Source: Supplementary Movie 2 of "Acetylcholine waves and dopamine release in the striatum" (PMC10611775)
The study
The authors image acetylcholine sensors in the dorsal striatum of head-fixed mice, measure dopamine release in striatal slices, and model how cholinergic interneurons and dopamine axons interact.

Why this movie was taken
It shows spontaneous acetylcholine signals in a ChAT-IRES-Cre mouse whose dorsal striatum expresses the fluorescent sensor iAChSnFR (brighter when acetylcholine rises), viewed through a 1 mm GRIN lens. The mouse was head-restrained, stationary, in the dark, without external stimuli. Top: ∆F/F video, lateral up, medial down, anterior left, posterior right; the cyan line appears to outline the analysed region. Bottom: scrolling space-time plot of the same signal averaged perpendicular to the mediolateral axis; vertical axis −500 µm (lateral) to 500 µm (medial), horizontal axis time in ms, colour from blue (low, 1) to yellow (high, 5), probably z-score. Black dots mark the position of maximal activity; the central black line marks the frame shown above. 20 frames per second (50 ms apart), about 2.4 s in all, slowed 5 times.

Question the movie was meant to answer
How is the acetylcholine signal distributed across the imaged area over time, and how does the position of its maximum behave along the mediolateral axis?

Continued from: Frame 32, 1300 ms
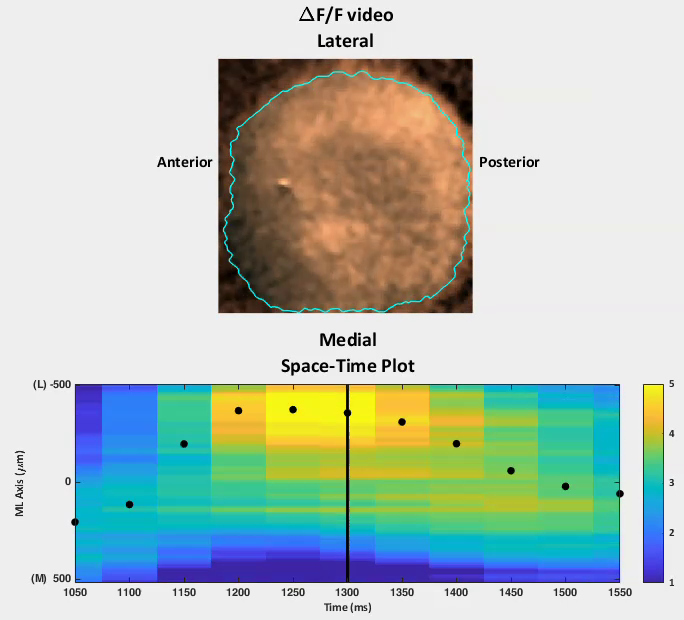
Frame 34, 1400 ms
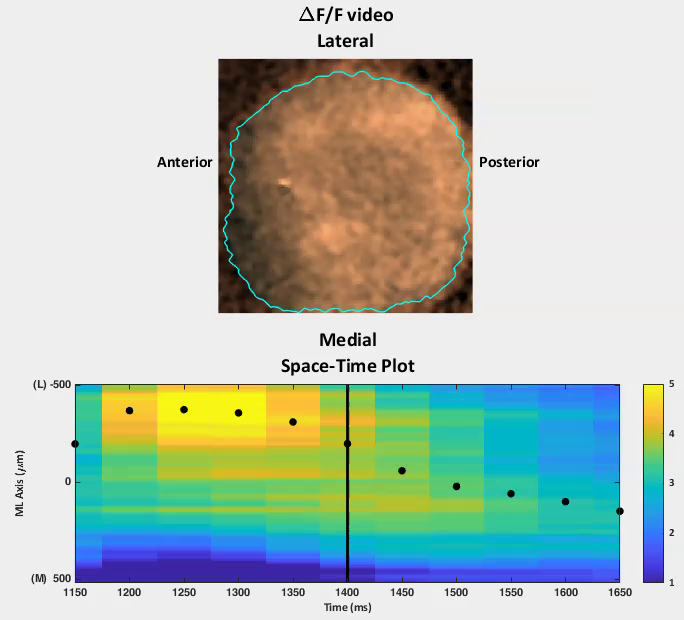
Lateral cholinergic axons now cut back their release, so acetylcholinesterase drains the burst while tissue medial of centre gains transmitter. Lateral signal falls from the top of the scale to about 4.4 by 1350 ms, then to 3.5–4.2, lowest at the far edge. Just medial of centre it rises from about 3.6 to 3.8, and tissue 300 µm medial from roughly 2.2 to 2.8.

The floor zone also retreats toward the medial edge, a retreat that had begun slightly by 1300 ms. Medial recovery therefore probably does not wait for lateral acetylcholine to fall, although the display ceiling could hide an earlier lateral decline.

The maximum moves about 45 µm, then 110 µm, to roughly 200 µm lateral. Acetylcholine there is falling as the marker arrives, so this part of the path reflects unequal loss and gain, not a crest. Medial gain still fits inward recruitment or staggered input.

In the tissue, lateral brightness fades, the central dim patch softens, and the dark anterior-medial zone shrinks slightly.

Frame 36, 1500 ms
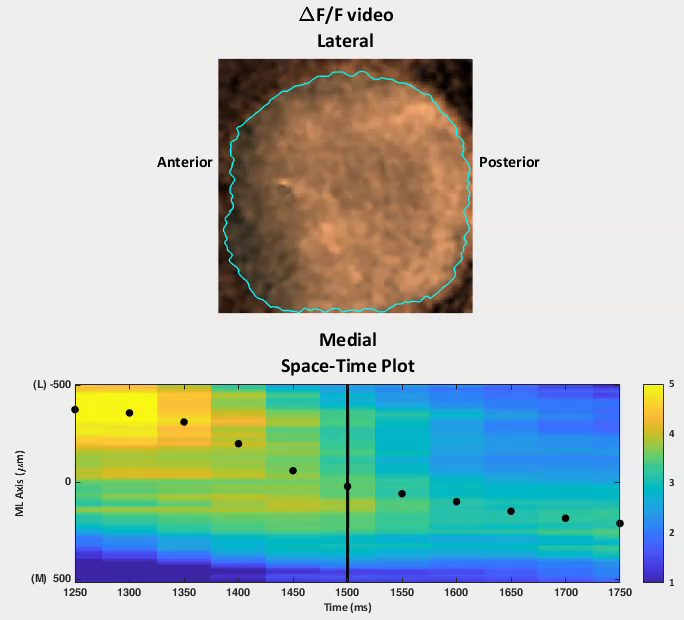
Lateral striatum keeps losing acetylcholine and the centre starts to follow, while the far medial striatum is still recovering. Tissue 200–400 µm lateral falls from 3.8–4.2 to about 2.9–3.4, with the far edge lowest. The centre stays near 3.7 until 1450 ms, then slips to about 3.5. About 100 µm medial, the signal peaks near 3.9 at 1450 ms and barely falls, and tissue 400 µm medial climbs from about 2 to 2.4. Lateral axons have probably cut release furthest below the clearance rate, while far medial axons still raise theirs.

The maximum moves about 140 µm, then 80 µm, to roughly 20 µm medial of centre, mainly because its lateral side empties. Yet each site has peaked in order: lateral tissue by 1250–1300 ms, the centre near 1450 ms, and far medial tissue still rising at 1500 ms. Inward recruitment along the axis would give this order, but so would a fading lateral episode that overlaps a later medial one. Staggered withdrawal of excitation or delayed inhibition could shape the loss.

In the tissue, lateral striatum dims along its whole length while the medial strip brightens slightly, both anteriorly and posteriorly.

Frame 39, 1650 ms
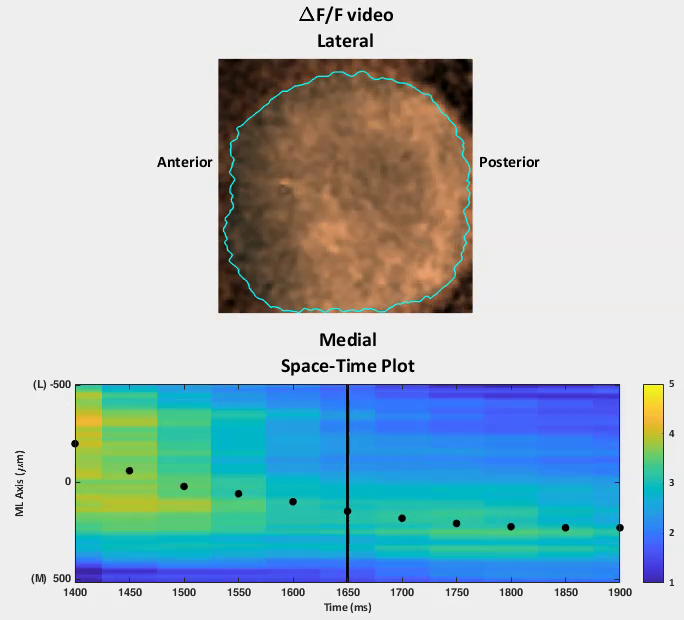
Lateral cholinergic release keeps subsiding and the centre follows, leaving acetylcholine concentrated in a medial band. Much of the lateral signal falls from about 3 to about 2.1–2.3, most steeply before 1600 ms, and the centre slips from about 3.5 to 2.7. Tissue 100–200 µm medial declines only to just above 3, and tissue 300 µm medial eases from about 2.9 to 2.7, so release there probably stays closer to breakdown by acetylcholinesterase.

The medial edge instead gains very slightly, to about 1.7, while tissue 400 µm medial falls, so the late medial recovery has largely stalled. The loss is thus graded from lateral to medial, which points to regionally different drive. In slices, thalamic input makes cholinergic interneurons burst and then pause, through a Kv1 potassium current promoted by dopamine (PMC12187130); such a pause could quiet the lateral side, but spikes are not measured.

The maximum moves steadily, 35–50 µm per frame, to about 150 µm medial. No crest grows beneath it, so unequal loss still drives the drift. In the tissue, the whole lateral side dims, posteriorly at least as much as anteriorly, while the medial strip hardly changes.

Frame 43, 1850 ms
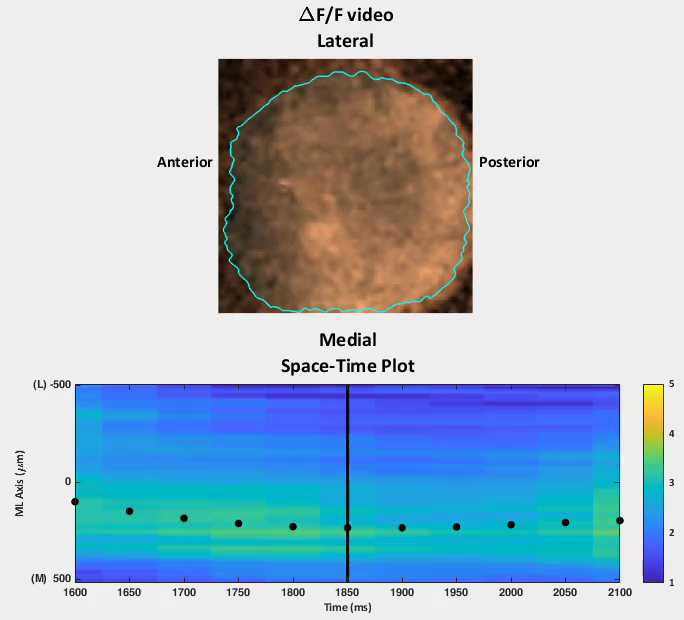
Medial cholinergic axons briefly raise their release while the lateral side keeps draining, so acetylcholine is again concentrated medially. Tissue about 250–350 µm medial gains modestly, from roughly 2.7–3.0 to 3.0–3.4 by 1750 ms, holds to 1800 ms and then starts to ease; the far medial side rises too, by about 0.4. Meanwhile tissue 200–400 µm lateral sinks from about 2.1–2.3 to 1.7–2. Loss spreads inward late: tissue about 130 µm medial stays just above 3 until 1800 ms, then drops to about 2.9.

The maximum's medial steps shrink from about 35 to 6 µm, ending near 230 µm medial, where it also rested in the earlier quiet spell. This recurrence suggests that medial tonic release, or local sensor response, biases the resting profile. The small medial gain means unequal loss alone no longer explains the drift, as I argued at 1650 ms.

In the tissue, the medial strip brightens slightly, anterior-medial tissue included, while lateral striatum dims both anteriorly and posteriorly.

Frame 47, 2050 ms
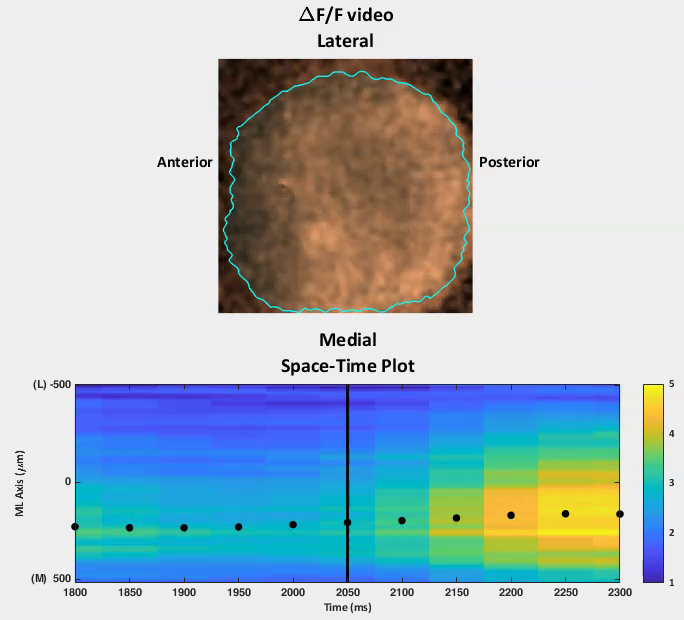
Medial and central striatum pass through a shallow trough, and their cholinergic axons then begin to release acetylcholine slightly faster than acetylcholinesterase clears it. About 200 µm medial, the signal eases from roughly 2.8 to 2.6 by 1950 ms, then recovers to about 2.9. The centre dips to about 2.4 and returns to just over 2.5, while the far lateral side stays near the floor.

The maximum holds near 230 µm medial, then drifts only to about 205 µm, so tissue already favoured at rest gains where it is. The tissue view changes very little, with a slight late brightening of central and medial striatum.

The earlier quiet spell had a similar medial bias, but its first gains were strongest in the centre and near-lateral tissue, whereas these are strongest medially. Resting acetylcholine alone therefore does not set where release picks up next. The timing and place of excitatory input could, since in other work cortical and thalamic glutamate release is needed for striatal acetylcholine transients (PMC10511323), but input is not measured.

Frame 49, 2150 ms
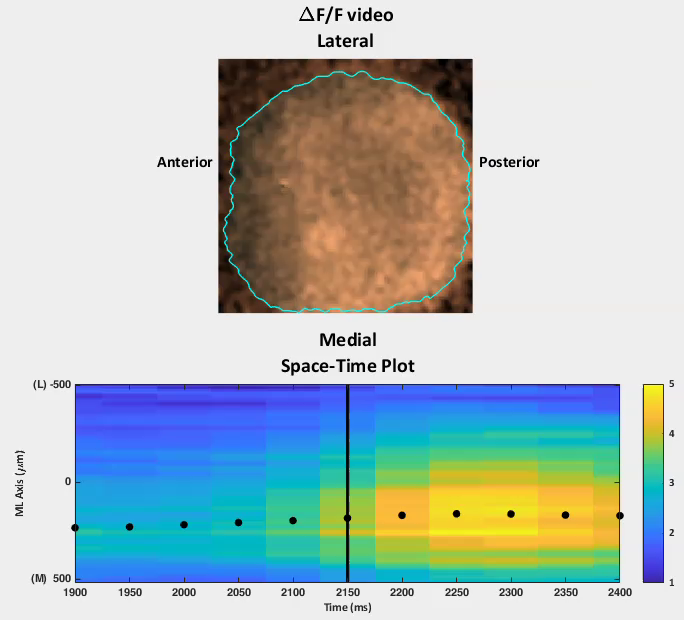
Cholinergic axons across the mediolateral axis now raise their release together, most strongly in medial-central striatum, so an episode grows in place rather than arriving from elsewhere. About 200 µm medial, the signal climbs from roughly 2.9 to 3.3 and then 3.9, outrunning acetylcholinesterase. The centre gains from about 2.5 to 3.25, tissue 200 µm lateral from about 2 to 2.6, and even the lateral edge lifts modestly. No delay between these sites is visible at 50 ms per frame, which favours a shared excitatory input graded in strength, although very fast local recruitment could look simultaneous.

The maximum moves only about 10 µm per frame, to roughly 180 µm medial, as the central flank fills in. The narrow band near 260 µm remains highest, so the marker again follows the broader profile.

No region loses acetylcholine here, so the opposition I raised at 1100 ms is not obligatory. In the tissue, anterior-medial striatum gains nearly as much as central and posterior medial striatum, so recruitment is graded from medial to lateral rather than along the anterior–posterior axis.

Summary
Cholinergic interneurons release acetylcholine through dense axons, and acetylcholinesterase removes it within milliseconds, so iAChSnFR follows the local balance of release and breakdown. In this resting mouse that balance kept changing by region. A medial episode, already waning, collapsed after −200 ms, and the lateral striatum took over from −100 to 50 ms. The centre and then far medial tissue rose from 50 to 250 ms, and that episode faded into a medial plateau, then a quiet spell around 800–900 ms. Lateral axons released a stronger burst from 1050 ms that saturated part of the display at 1250–1300 ms. It drained from lateral to medial, leaving a medial bias by 1650–1850 ms. From 2050 ms a medial-central episode grew in place, approaching the top of the scale by 2250 ms in the plot ahead. Diffusion is too slow to carry transmitter between these sites, so separate axon groups probably released in sequence, through local recruitment, staggered shared input or both. Spikes, inputs and dopamine were not measured.

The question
The movie answers the descriptive question clearly. Acetylcholine is unevenly distributed, and its maximum alternates between rest near 185–245 µm medial and excursions to about 375–420 µm lateral. Frames from −150 to −50 ms and 1100 to 1200 ms show rapid outward shifts; 50 to 250 ms shows a fast return and 1300 to 1650 ms a slower one; 2100 to 2150 ms shows growth almost in place. The changes are organised mainly along the mediolateral axis.

Whether these are travelling waves is answered only partly. After the second lateral burst, sites peak in order from lateral (about 1275 ms) through the centre (about 1375–1450 ms) to 225 µm medial (about 1460 ms), roughly 3 µm per ms, as a wave would. But two fixed mediolateral profiles, one lateral and one medial, capture about 97% of the variation and can produce the same order when they overlap in time. Central loss at −100 ms and near-simultaneous growth at 2150 ms also show that the maximum can move, or acetylcholine rise, without a travelling crest. The marker follows the middle of the high zone rather than the exact peak, and the 50 ms sampling and display limits restrict the reading. The mechanism is not tested.

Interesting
First, the far medial signal reaches the floor during both lateral episodes (0–50 and 1150–1400 ms), but opposition is absent at 2150 ms. Opposed inputs, dopamine acting on D2 receptors (PMC10511323) or inhibition between cholinergic interneurons (PMC7547109) could cause it. Confidence is moderate for the pattern and low for the cause, since normalisation could contribute. Unnormalised sensor traces, dopamine imaging, and D2 or nicotinic blockade would test this.

Second, the maximum returns to about 230 µm medial in quiet periods (900 and 1900 ms), suggesting stronger tonic release there. Confidence is low to moderate, because expression or optics could bias it. Interneuron silencing and calibration with a binding-dead sensor would separate these.

Third, the dark anterior side and the bright posterior and medial patches are largely fixed: from 50 to 250 ms anterior-medial tissue gains as much as posterior-medial tissue despite looking darker. The lateral episodes do gain somewhat more posteriorly. Confidence is high that medial episodes span this axis, and low for the cause of the lateral bias, which lens optics or expression could produce. Faster imaging of many such events, with calcium imaging of the interneurons, would show whether release truly propagates or two regions are driven in turn.

